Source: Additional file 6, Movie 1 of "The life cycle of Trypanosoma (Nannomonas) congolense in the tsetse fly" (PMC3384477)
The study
The authors infect laboratory tsetse flies (Glossina morsitans morsitans) with Trypanosoma congolense savannah strain 1/148, dissect them 2 to 78 days later, and compare the shape of the parasites in the midgut, proventriculus, proboscis and cibarium. Most measurements are on fixed cells with DAPI-stained DNA.

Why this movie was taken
It shows living, unfixed parasites released from a proboscis dissected 13 days after infection. No fluorescent marker is seen; the grey image looks like phase contrast, but the caption does not state the optics. It is a single field. The caption names two cells: a trypomastigote at upper left (a form with the kinetoplast, the mitochondrial DNA body, behind the nucleus) and an epimastigote at lower centre (kinetoplast in front of the nucleus). The third cell, near the middle, is not named. Frame interval and scale are not given; the file has 28 frames.

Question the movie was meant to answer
What do the different parasite forms from the proboscis look like when alive, and how does each cell, and each part of it, move?

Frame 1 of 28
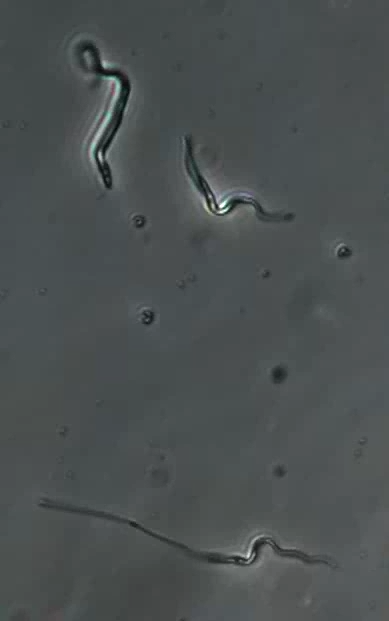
These are three living Trypanosoma congolense cells washed out of a tsetse proboscis, where parasites arriving as trypomastigotes become epimastigotes and eventually give rise to the metacyclics that infect mammals. In trypanosomes generally, one flagellum runs along the body to the anterior end. Its dynein-driven axoneme, stiffened by the paraflagellar rod, usually beats from tip to base, and because it is attached it bends the cell and pulls it flagellum-first. A corset of microtubules under the membrane resists that bending. Becoming an epimastigote moves the kinetoplast, and with it the flagellar base, in front of the nucleus, so part of the body may be left without a motor. The movie can test whether motion is divided that way.

In this frame the trypomastigote is thick and bent along most of its length, its looped end probably the anterior and its blunter end the posterior. The unnamed central cell is shorter, with one sharp bend and a wavy end; its form cannot be assigned without DNA staining. The epimastigote is very long: tight bends are confined to one end, presumably the flagellated anterior, while a thin, nearly straight extension, probably posterior, trails behind. A single frame shows bending but not beat direction, swimming or stiffness.

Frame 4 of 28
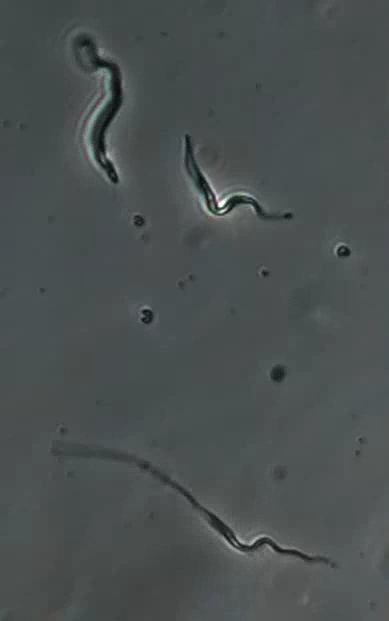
The epimastigote now shows the division of labour suggested earlier: its wavy, presumably anterior end changes shape, and the long extension is probably carried along. It largely holds its posture, then within the last step the sharp bend opens and the whole extension swings sideways, while the anterior tip stays put, perhaps lightly stuck. The extension's base turns more steeply than its far end, which lags in a smooth arc. That suits a slender, elastic microtubule-supported rod dragged through fluid with no beat of its own, although local fluid flow could contribute; nearby particles hardly move.

The trypomastigote flexes along most of its body, straightening and then curving again as its looped end opens and re-forms. This fits a flagellum attached along much of the cell. Its blunt end moves little, so it is flexing without clear swimming. The central cell keeps its bends, perhaps because it is stuck or its flagellum is inactive. The frames do not resolve beat direction.

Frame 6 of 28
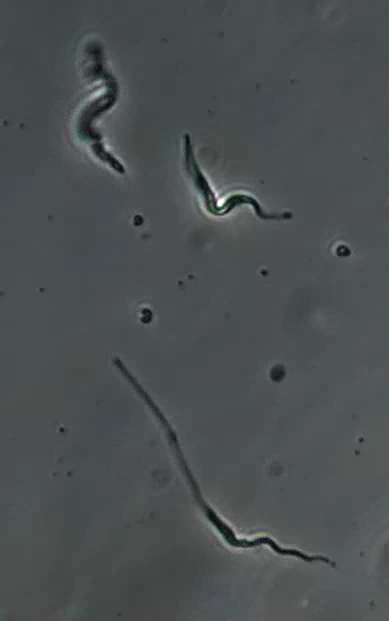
The epimastigote's extension now behaves like an elastic rod catching up with its base. Most of the swing comes in the first step: the far end sweeps through a large arc and its backward curve nearly disappears. In the second step the extension barely turns, but finishes straight and sharp. The base and wavy anterior end change far less and the anterior tip stays put, so a small rotation there is amplified along the long lever. Straightening without any new bend travelling along it supports a passive extension, its microtubule corset probably springing back as drag falls. The earlier blur could reflect speed or a tilt out of focus.

The trypomastigote tightens from a gentle curve into a deep S, and its blunt, probably posterior tip is drawn in slightly. That short end stays fairly straight while the thicker body bends, so it may be stiffer or lack flagellar drive. The opposite end is blurred, suggesting bending in three dimensions. The central cell still holds its posture.

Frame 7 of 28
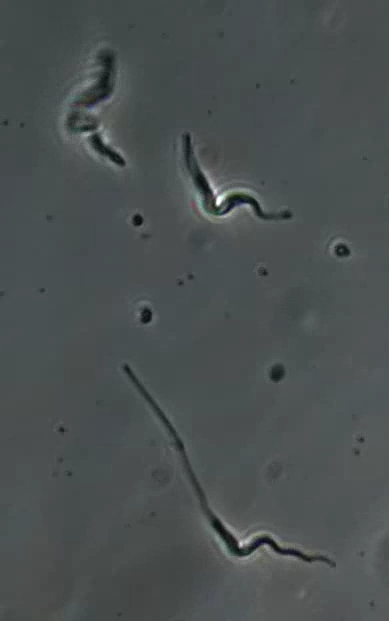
The trypomastigote's motor now drives the body into a more compact, three-dimensional bend. The shallow turn beside its short, blunt end closes into a tight loop, so part of the cell probably tilts out of the focal plane and the body only appears interrupted there. Its far end draws in at the same time. The short blunt end keeps its direction and shifts only slightly, so strong flexing still produces little travel, and the view that this end is stiffer or undriven holds. An attached flagellum winding around the body could twist it this way, but the handedness and beat direction are not visible.

In the epimastigote, the bend where the thick body meets the wavy end deepens while the anterior tip stays put. That shortens the driven region, so the extension is drawn toward the anterior by a small amount, keeping nearly the same gentle shape. It is again carried along rather than beating. The central cell barely changes.

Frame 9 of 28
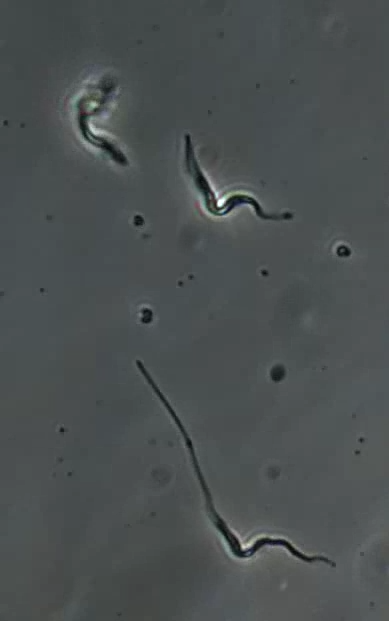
The trypomastigote's bend now appears to travel along the body, the first hint of beat direction. The tight loop moves stepwise away from the blunt end, and a shallower curve follows on that side, while the far end draws in and blurs, probably tilting out of focus. If the blunt end is posterior, this bend runs base to tip, opposite to the usual forward-swimming beat. Trypanosomes can reverse their beat, but a rolling helical body, too few frames per beat or a wrong guess about polarity would look similar. The blunt end again holds its place, so bending still yields little travel.

The epimastigote's extension swings slightly about its base in the first step, then nearly stops, even as the wavy end's small ripples merge into a broader arch. A slight angle midway stays at the same point along the extension, so it is probably structural rather than a travelling wave, again supporting a passive rod. The central cell keeps its bends.

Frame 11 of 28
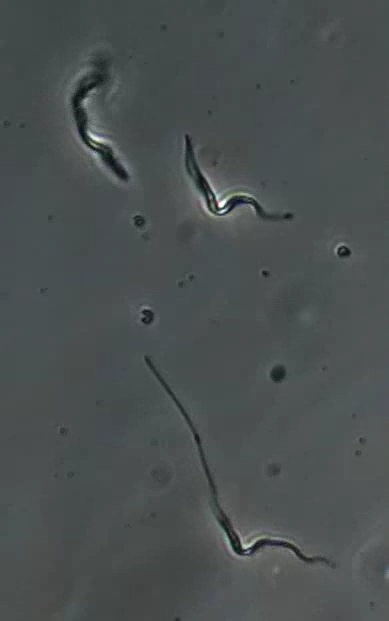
The trypomastigote now unwinds, as an active flagellum would allow by relaxing or reversing the bend it had imposed, with the microtubule corset probably springing back too. The tight loop opens first into a broad C as the still-blurred far end reaches outward; the body then straightens into a shallow S, and only in this second step is the blunt end pushed outward. Both ends have moved apart, so this is extension more than swimming. The bend beside the blunt end deepens and relaxes at nearly the same place, so this interval does not support the base-to-tip wave suggested earlier.

The epimastigote's extension pivots slowly from the bend at its base, while the wavy end changes little. Its outer half shifts sideways without turning, slightly sharpening the midway angle. That suits drag holding back a passive rod; the angle is therefore not completely rigid, perhaps a more flexible point. The central cell still keeps its bends.

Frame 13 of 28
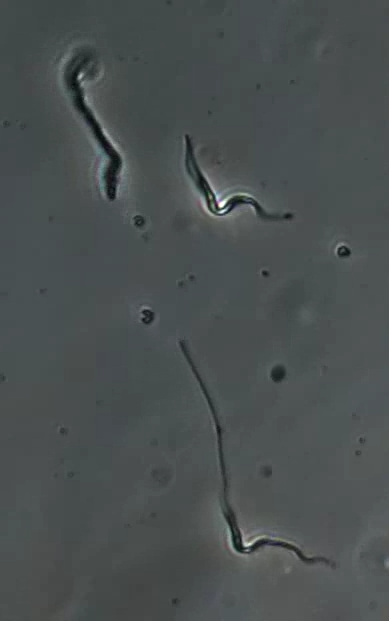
The trypomastigote coils and then extends again, as a bend of opposite sense replaces the earlier curve beside its blunt end, probably driven by the attached flagellum. In the first step the middle straightens and curvature concentrates at the far end, which hooks tightly out of focus and shortens the cell's visible span, while a small reverse bend appears next to the blunt segment. In the second, both ends move apart and the reverse bend sharpens, so the blunt segment swings while staying straight. Curvature gathering at the far end while an opposite bend forms near the blunt end suits base-to-tip propagation, but tilt, rolling or too few frames per beat could look the same. Net travel is still small.

The epimastigote's thick body and extension rotate together about the bend joining them to the nearly unchanged wavy end, by roughly 6° per step, much faster than over the previous interval. That bend tightens, probably by local flagellar force. The extension's outer half lags slightly in the first step and catches up in the second, so the midway angle sharpens and then eases, again like a passive elastic rod under drag. The central cell is unchanged.

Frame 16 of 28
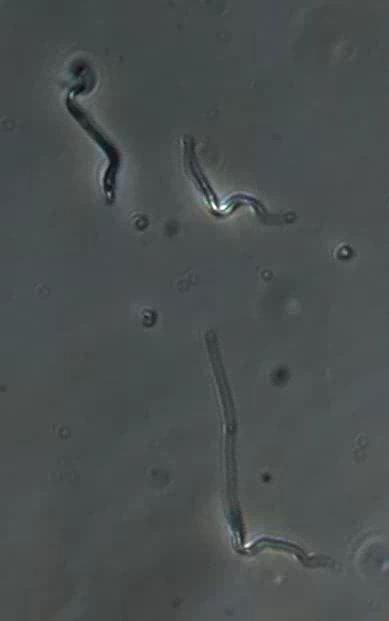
The trypomastigote concentrates its flexing in the far third of its body, while the middle stays straight and the blunt end almost still. The far-end hook becomes a sharp kink, which nearly opens while small irregularities appear on the adjacent straight part, then re-forms at about the same place with a blurred loop beyond it. This repetition suggests that the flagellum is still cycling actively, not just releasing one stored bend. Successive tip-to-base waves sampled too sparsely, or a locally rocking bend, would look alike, so direction remains unresolved. Motor force bends the cell without moving it anywhere.

The epimastigote's extension keeps turning toward the wavy end about the bend at its base, but in smaller and smaller steps. Its outer half turns more than its inner half, easing the midway angle, as expected of an elastic rod relaxing as drag falls. The wavy end changes little, and the central cell holds its posture. The thicker, double outlines reflect a focus shift shared by the particles, not swelling.

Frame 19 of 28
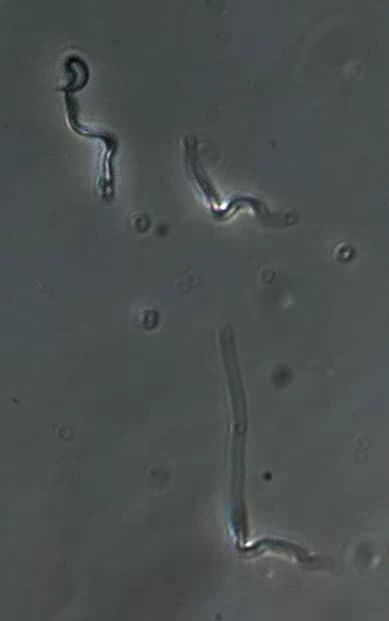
The trypomastigote's bends shift in conflicting directions, so this interval does not settle which way its flagellum beats. The sharp kink beside the far-end hook is followed by a shallow bend in the previously straight middle, which then deepens closer to the blunt end, as a tip-to-base beat, the usual forward-swimming direction in trypanosomes, would do. Yet the bend beside the blunt end sharpens and shifts slightly toward the far end, lengthening the straight segment behind it. Local growth of a new bend, or rolling of the body, could mimic either movement, and T. congolense in blood can switch between both beat directions (PMC4752354). Meanwhile the hook closes into a loop, with what is probably the anterior tip crossing the body. The blunt segment swings without itself bending, and the cell hardly advances.

The epimastigote's extension keeps turning toward the wavy end, so the earlier slowing was not a final settling. Its outer half barely moves at first, then catches up and eases the midway angle, again fitting a dragged elastic rod. The wavy end changes little, so the driving force may be local to the bend. The central cell still holds its posture.

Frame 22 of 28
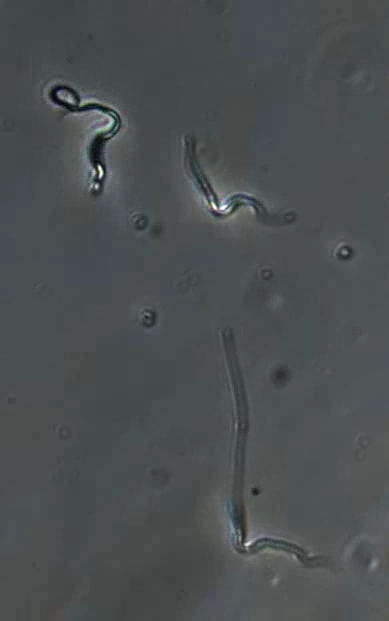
The trypomastigote's flagellum is fully active, and the far end opens and recoils within two successive steps. When its loop unfolds, a thin, tapered, wavy tip comes into focus, which strengthens the view that this end is anterior; then the tip curls back across the body. Meanwhile the bend beside the blunt end broadens into a U and moves well away from that end, while a curve of opposite sense appears behind it, so only a short posterior cap now looks undriven. Two bends of alternating sense, the older lying farther forward, look like a base-to-tip wave, although rolling of a three-dimensional bend or missed beats could produce the same. The coiling draws the anterior end inward, while the blunt end moves little.

The epimastigote's extension has almost stopped turning, as its base and wavy end change little, consistent with a rod that moves only when its base does. A small particle drifts alongside without the extension following, so local flow is not visibly swinging it. The central cell is unchanged.

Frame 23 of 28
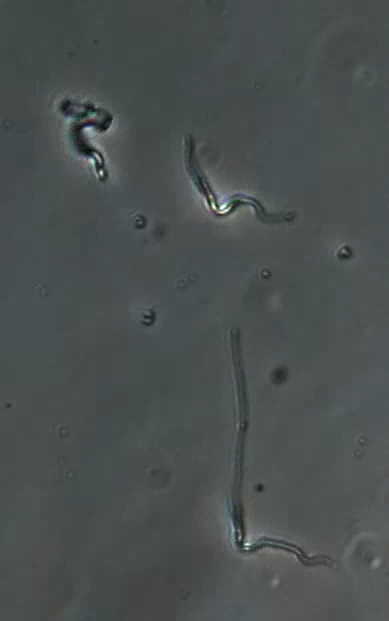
The trypomastigote's flagellum now winds the cell into its most compact shape so far, drawing both ends inward within one step. The curve on the blunt side of the U deepens and bows outward, the U itself tightens, and much of the middle thickens and blurs, so the body is probably coiling out of the focal plane. The posterior end is this time clearly pulled in and turned, yet this is shortening, not demonstrated swimming. The deepened curve also lies farther from the blunt end, a second shift toward the anterior. Base-to-tip bending could produce that, but so could rolling of a coiled body.

The epimastigote's extension was not quite at rest: its outer half turns toward the wavy end's side while its inner half and base hardly move, straightening the midway angle. Elastic recoil of a passive rod fits best, although a nearby particle drifts the same way, so weak local flow could contribute. The central cell keeps its posture.

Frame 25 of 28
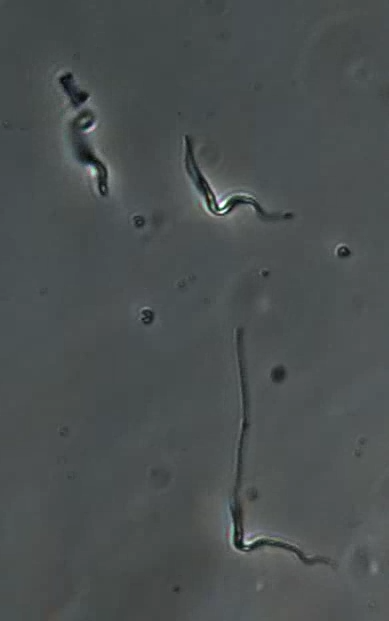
The trypomastigote's flagellum and elastic microtubule corset now unwind the compact coil. The coiled anterior part, still partly out of focus, swings out over both steps until it roughly lines up with the body, while the short, blunt posterior end reaches outward mainly in the second step. As both ends separate, this is again extension, not net swimming. The body is not simply relaxing, however: the curve beside the anterior part closes into a small ring, and the body appears interrupted there, probably because it turns steeply through the focal plane. A similar ring formed earlier, but nearer the blunt end, which supports repeated three-dimensional beating or rolling. Close behind the anterior coil the body keeps its outward bow, and a small reverse bend persists beside the blunt end; beat direction remains unresolved.

The epimastigote's extension makes only a slight further turn toward the wavy end's side, mainly in its outer half, while the point where it joins the thick body barely moves. A nearby particle now drifts the opposite way, weakening the local-flow explanation offered last time and favouring slow elastic recoil. The extension looks thinner because focus has changed. The central cell keeps its bends.

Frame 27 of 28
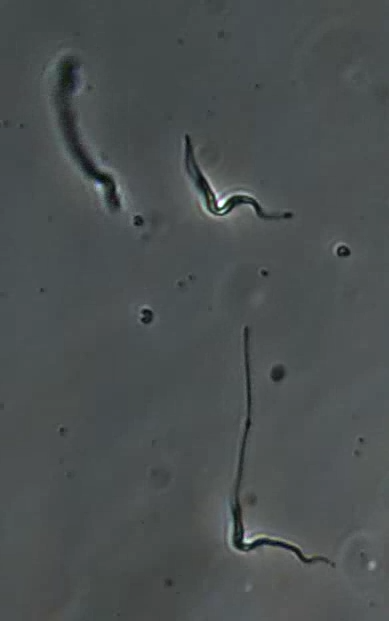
The trypomastigote now releases nearly all of its coil and reaches one of its longest, straightest postures, so its bending is reversible and the microtubule corset probably helps spring the body back as the flagellum's bending moves on or eases. Release comes in two stages: the small ring first opens into a broad C, bowed farther forward than before, while the anterior part folds back beside the body; then that part swings out quickly and the middle unrolls into one gentle arc. The body is continuous again, supporting the view that the earlier gap was a steep turn through focus. The small bend beside the blunt, presumably posterior end survives throughout, suggesting the flagellum still holds or renews curvature near its base. A bend that shifts forward and fades there would suit base-to-tip travel, but rolling remains possible. Both ends finish farther apart, so this is again extension.

The epimastigote's extension turns slightly more toward the wavy end's side, both halves together with the midway angle kept, while its thick body barely moves. Slow recoil where the two join, or a very small rotation of the base, would explain this. The central cell is unchanged.

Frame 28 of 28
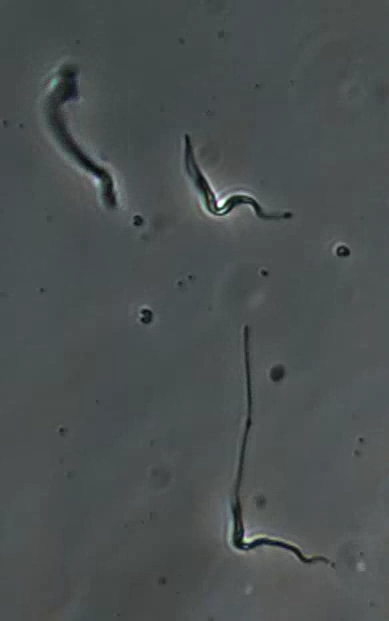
The trypomastigote's attached flagellum begins bending the body again one step after its near-full extension, so the straight posture was a brief phase of the cycle. New curvature is strongest near the presumed anterior end, where the tip hooks inward, the adjacent body bows outward and the end darkens, probably by tilting through focus. The small bend beside the blunt, presumably posterior end persists but eases slightly. Bending that starts near the anterior end could mean a tip-initiated beat, the usual direction in trypanosomes, but a rolling helical body would look the same. Earlier bends instead tended to appear beside the blunt end and be found farther forward later, so direction stays unresolved at this frame rate, as does swimming.

The epimastigote's extension and wavy end are essentially still. A particle beside its thick body drifts while the extension stays put, consistent with a rod that has finished recoiling. Overall, the movie supports motion driven along most of the trypomastigote, but mainly at the epimastigote's anterior, with the extension carried passively. The central cell never clearly moved; whether it was stuck or inactive remains unknown.

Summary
Each trypanosome is moved by one flagellum working against an elastic microtubule corset, so where the flagellum attaches should determine which parts beat. The frame interval is unknown, so times are frame numbers. The trypomastigote flexed throughout. It folded into a tight three-dimensional loop by frame 7, cycled a hook at its presumed anterior end around frames 13–16, coiled most compactly at frame 23, unwound through frame 27 and began bending again near the anterior at frame 28. Bends of alternating sense repeatedly appeared beside its blunt end and later lay farther forward (frames 1–12, 12–23 and 20–26). Its ends drew together and separated, but its extended posture shifted only about a tenth of its span toward the blunt end.

The epimastigote's long, presumably posterior extension turned by about 75°. Just over half of this came by frame 7, almost all between frames 3 and 5; a second, smaller burst at frames 11–14 was followed by slowing until it was almost still at frame 28. Its outer half lagged during faster turning and later caught up, like an elastic rod dragged through fluid. The wavy end reshaped mainly early, while its tip stayed in place. The central cell held its bends throughout.

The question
The movie answers this partly. It clearly shows three living shapes: a thick trypomastigote that bends along most of its length, a long epimastigote with a wavy end and slender extension, and a shorter, bent cell that stays still (frames 1, 7 and 28). Frames 7, 16, 23 and 27 show the trypomastigote's repeated bending. Frames 3–5 and 11–14 best show the extension swinging without waves of its own, and frames 16–28 its slowing. That the epimastigote's anterior drives this swing is inferred, because the wavy end barely changed during later turning. The trypomastigote's bends look base-to-tip, the reverse of usual forward swimming, but a rolling body or too few frames per beat could produce this, and frames 17–19 conflict. T. congolense in blood can beat both ways and mostly tumbles (PMC4752354). Speed and the central cell's form remain unresolved. Polarity is inferred from shape; it agrees with long-posterior epimastigotes and anteriorly undulating trypomastigotes reported from the proboscis (PMC10765672).

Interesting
The epimastigote's extension carries a small dark spot where it bends slightly, at the same place from frame 1 to 28. It could be an organelle or a weak point in the microtubule corset. The spot is clear, but its identity is a guess; DNA and tubulin staining or electron microscopy of such cells could test this.

The epimastigote's presumed anterior tip stays in place while the rest turns. It may adhere to the glass; T. congolense from the fly first attaches to surfaces by the flagellum's anterior tip (PMC5957336). I am fairly sure it is held, but not how. Gentle flow, non-stick coverslips and staining for attachment proteins would help.

The central cell keeps sharp bends without visible beating. It may be stuck, dying, or held bent by a stalled flagellum; I cannot choose. In the paper's movie of clustered epimastigotes, most broad bodies also hold still while a few narrow parts bend, so stillness alone does not show death. Faster, longer imaging with a viability dye, then detaching the cell and detergent extraction to see whether the cytoskeleton keeps the bend, could separate these.

